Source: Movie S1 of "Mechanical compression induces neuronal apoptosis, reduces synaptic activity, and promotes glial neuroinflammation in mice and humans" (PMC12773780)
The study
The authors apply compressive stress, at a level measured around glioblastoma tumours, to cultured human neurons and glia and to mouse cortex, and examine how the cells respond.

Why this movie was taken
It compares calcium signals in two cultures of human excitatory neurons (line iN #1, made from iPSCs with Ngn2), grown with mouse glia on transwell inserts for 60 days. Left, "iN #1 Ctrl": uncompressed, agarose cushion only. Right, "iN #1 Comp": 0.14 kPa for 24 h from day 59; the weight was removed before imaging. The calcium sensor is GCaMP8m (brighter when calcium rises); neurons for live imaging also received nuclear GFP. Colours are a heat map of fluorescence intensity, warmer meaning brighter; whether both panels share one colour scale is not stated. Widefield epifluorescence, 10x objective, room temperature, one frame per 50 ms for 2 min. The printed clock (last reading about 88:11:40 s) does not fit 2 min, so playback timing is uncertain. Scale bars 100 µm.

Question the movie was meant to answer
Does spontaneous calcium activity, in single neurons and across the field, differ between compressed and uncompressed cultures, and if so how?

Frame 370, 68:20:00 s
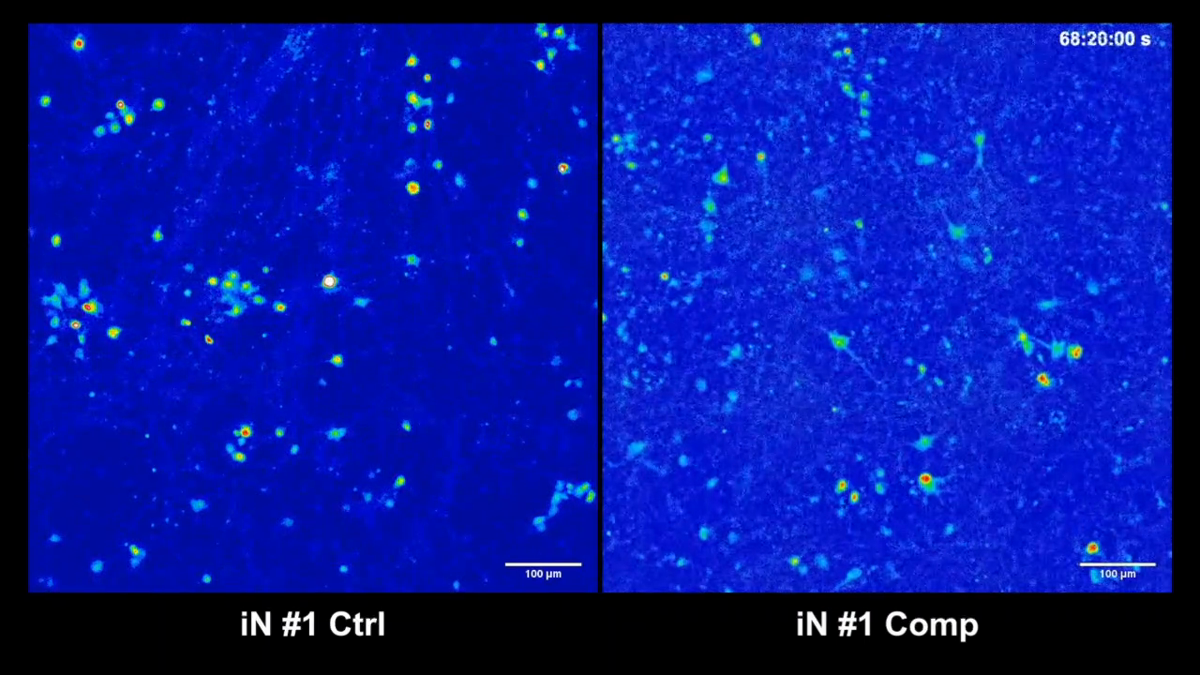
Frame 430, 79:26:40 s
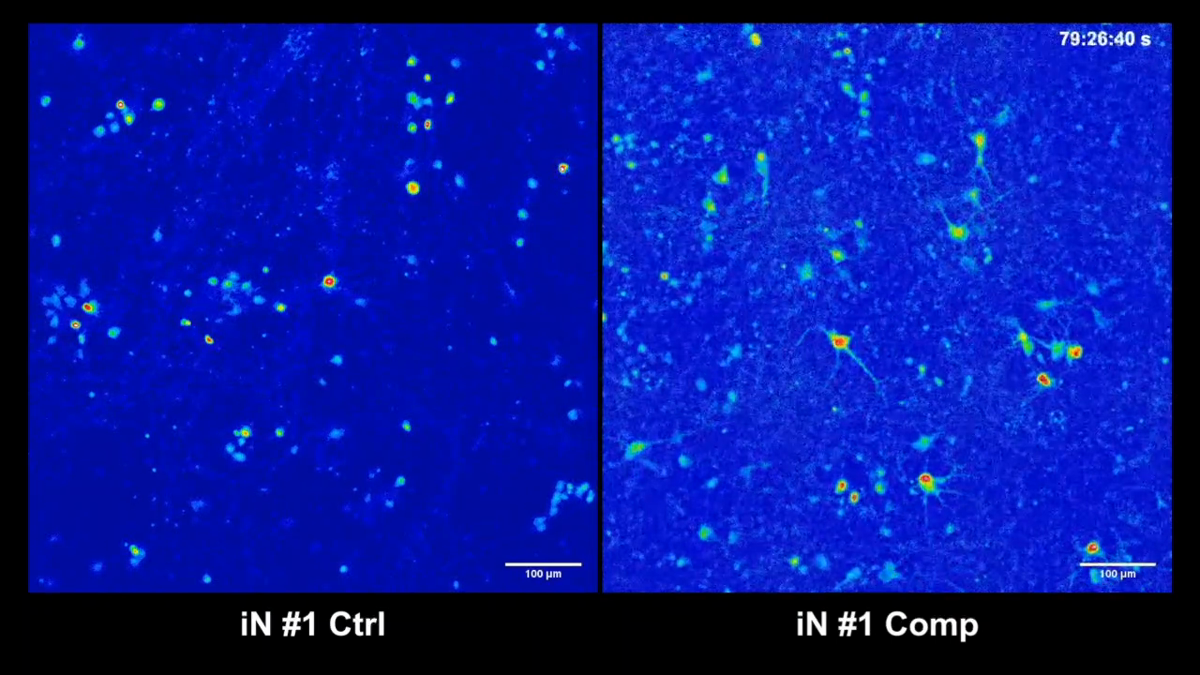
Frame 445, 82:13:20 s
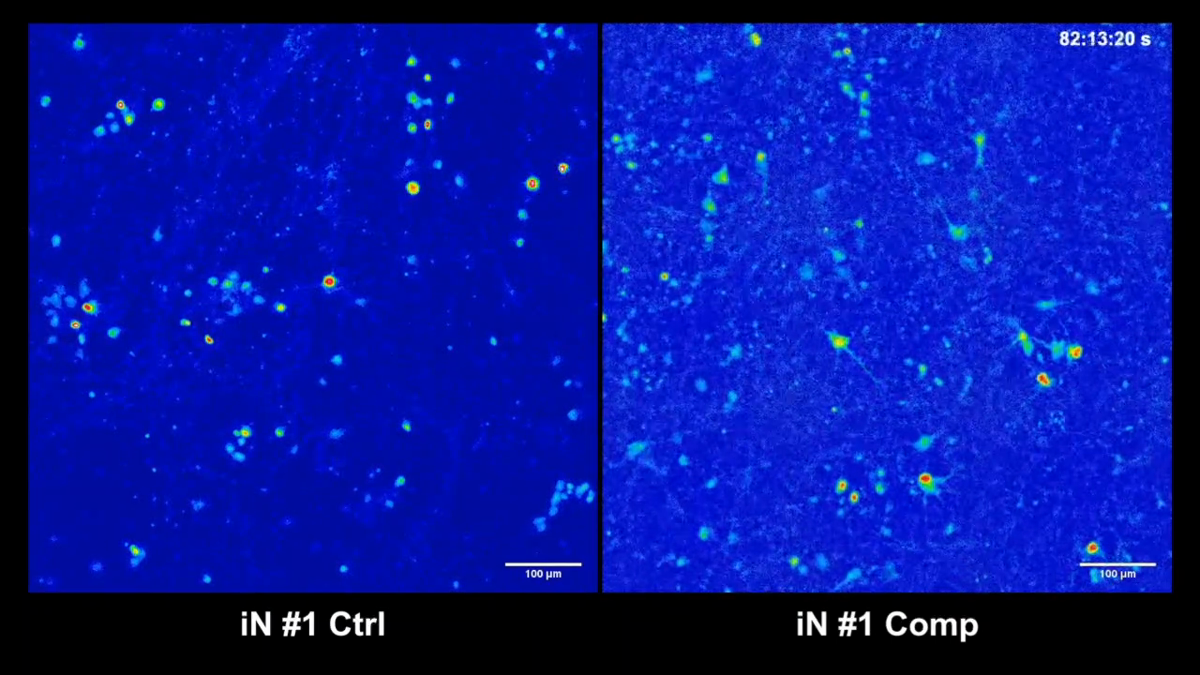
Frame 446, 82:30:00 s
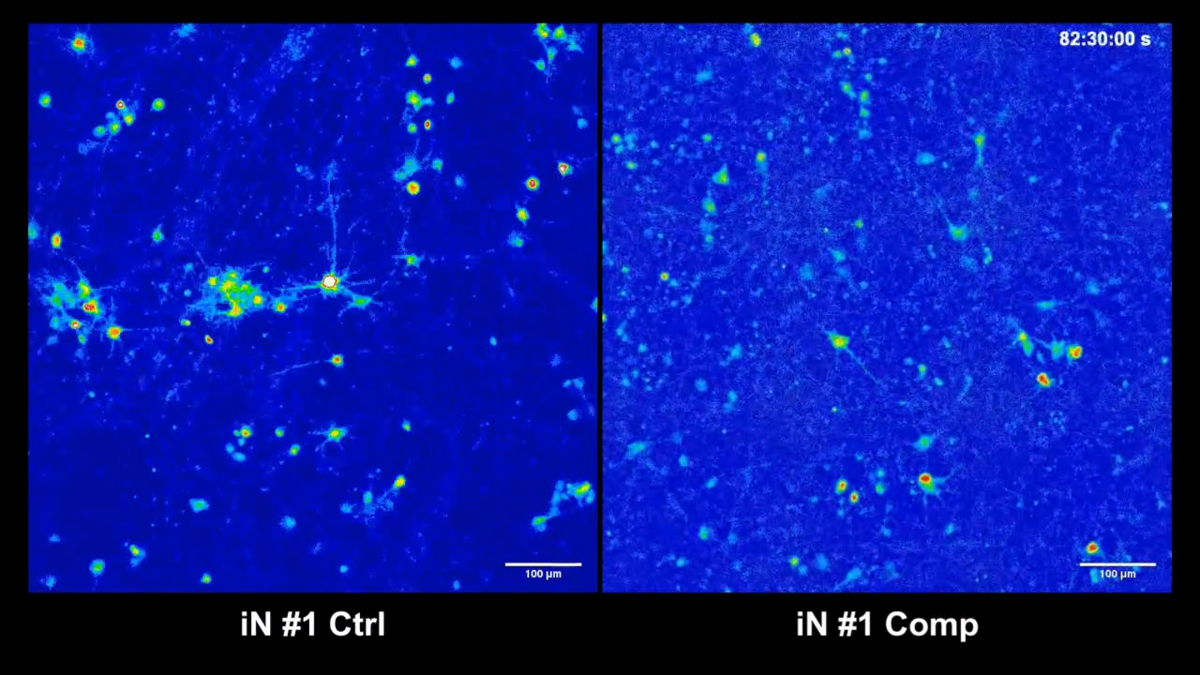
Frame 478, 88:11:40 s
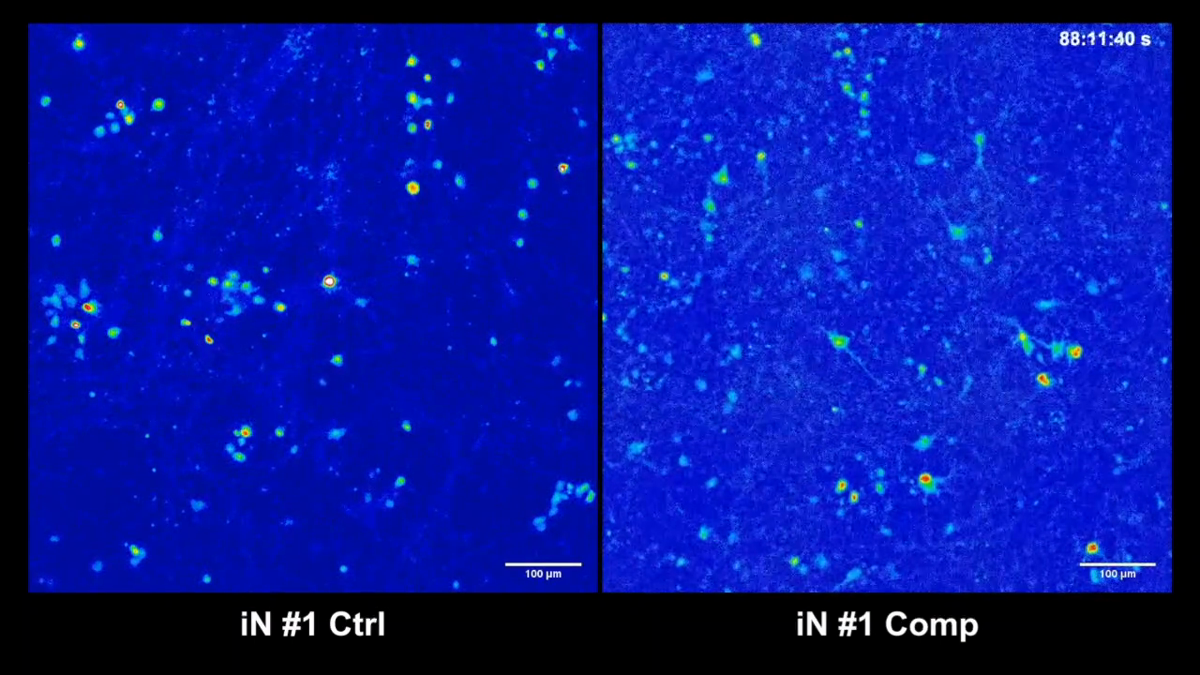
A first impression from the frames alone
Compressed network bursts once, but vigorously: ignition looks impaired more than conduction. Seen: the compressed field is level at frame 409. By frame 423 cells hundreds of micrometres apart are bright together, the central soma reaches the top of its display, and long processes and a fine mesh appear that were barely visible before. The signal is falling at 430 and nearly gone by 445, with no second round. Known: fast co-activation over such distances fits spikes and synapses. Inference: 24 h of compression left enough axons and synapses for field-wide recruitment, and the main deficit may be a higher ignition threshold or too little starter activity rather than disconnection. A rare but strong event is not what uniformly weak synapses would most simply predict. One event in one field cannot establish a rate, and amplitude cannot be compared with the control because the colour scales may differ.

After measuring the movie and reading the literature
Compressed nerve network still fires together, but rarely
After a day of gentle compression, one filmed field of cultured human nerve cells lit up together once while one uncompressed field did so about six times; the single event reached across the field but was brief, so the film cannot tell whether starting or sustaining such bursts is the main problem.

The test that would separate failed ignition from failed conduction, stimulating known numbers of cells, cannot be run on this movie. With 1 compressed event against about 6 in one field each, even the rate difference is only suggestive (p=0.06).

A cultured network of excitatory neurons normally falls quiet and then fires together. Here the compressed field is flat to frame 420, partly lit at 421 and fullest at 423. The event recruits 49 of 96 traced spots across about 0.67 mm; quiet windows give 0-2. Drift is negligible and cells rise by differing fractions, so it is not a focus jump or blended frame. Five complete control bursts recruit 62-66 of 83 spots.

Two features were missed. The compressed burst is brief: spots of similar rise stay above half-peak for 3 frames, against 6-19 in five control bursts, although one control burst is equally short by bright area. And the compressed field had earlier local events, of 5 and 3 spots, that did not spread.

Seen, then, is that enough connection remained in this field for wide recruitment. Untested is why bursts were rare. The reader argued that uniformly weak synapses would not most simply predict a rare, strong event. Published work says otherwise: in homogeneous rat cultures, AMPA-receptor block lowered burst frequency while coherent activity was maintained (PMC7781611). Other measurements also go against selective ignition failure. Large control single-cell events also fail to spread, and the compressed burst rose in a more staggered way and ended sooner. Encoding limits the onset comparison.

The paper largely plots the pattern. Mean synchronous frequency is lower in three of three lines, significant in two and not in the line filmed; synchronous amplitude is unchanged in two lines and higher in one. Against vigour, its own compressed trace shows one small event, and single-neuron amplitude falls in this line. Figs. 1, 2 and S2 show fewer neurons, fewer puncta and fewer primary dendrites. I found no burst duration, recruited fraction or failed local events.

My conclusion: most likely a sparser, weaker but connected network that reaches burst threshold rarely (about 55%); chance or field choice is the main rival (about 25%) and selective ignition failure is less likely (about 15%). This is a new example of a known pattern. What is left as new is one brief burst and two local events in one field, worth checking in the authors' existing recordings.

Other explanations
1. Selective ignition defect with intact conduction (the reader's view). For: wide recruitment (49 of 96) and two local events that stayed local. Against: the control also has two large single-cell events (5.9 and 6.3 units) recruiting only 2 and 1 of 83 spots; the compressed rise was more staggered (first-frame fraction of peak 0.21, against 0.42-1.00 in controls; a check, limited by encoding); the burst was short; weakened synapses give the same pattern. About 15%.
2. Field selection or chance. For: six against one gives p=0.06; iN #1 synchronous frequency is not significant (P=0.3312); Fig. 2E shows a different compressed field. Against: single-cell frequency is lower in all three lines, synchronous frequency in two. About 25% as the main cause of this movie's difference.
3. Artefact (focus, drift, splice, display). Against: drift at most 0.15 px; cells rise by differing fractions; smooth decay. The control panel's frame difference is somewhat raised at 421 (0.104 against about 0.04), as expected at an encoder refresh, but its mean does not rise. Under 2%.
4. Glial wave or handling-evoked response. Against: near-simultaneous onset over hundreds of micrometres and neuronal shapes; not excluded by a test. About 3%.

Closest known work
PMC12773780 (source; passages and figures opened): same system; plots lower mean synchronous frequency with undiminished amplitude; no initiation or duration analysis.
PMC7781611 (passages opened), nearest outside paper: CNQX in homogeneous rat cultures reduced burst frequency but maintained coherent activity. Same pattern; differs in species, in using receptor block (NMDA also blocked) and in having no compression.
PMC3704913 (opened): rat culture bursts are locally nucleated waves. Same framework, no injury.
PMC6554329 (passages opened): initiation zones and excitability govern burst start and spread. No compression.
PMC9208011 (passages opened): acute mechanical injury altered functional connectivity; that study found strengthening.
PMC6984807 (not opened; abstract opening): recovery after laser ablation.
Left as new: one brief burst and two local events that stayed local after compression, from a single field.

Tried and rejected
- Burst-rate test: six against one gives p=0.06, five against one p=0.11; not significant.
- Aligning movie bursts to Fig. 2F to fix playback speed: intervals (about 95, 95, 55, 100, 100 frames) do not match well. 478 frames over 2 min would be 0.25 s per frame, but this is unproven, so durations stay in frames.
- Leader cells: two of three main cells active at 51-55 were also in the first group at 421; the third was not. With 12 of 49 early, this is too weak to claim.
- Conduction speed: rejected because of duplicated frames and encoder-locked onsets.
- Amplitude comparison between panels: rejected because colour scales may differ and whites clip.
- Some small jumps in a check are flicker of static spots; the local events rest on checks.

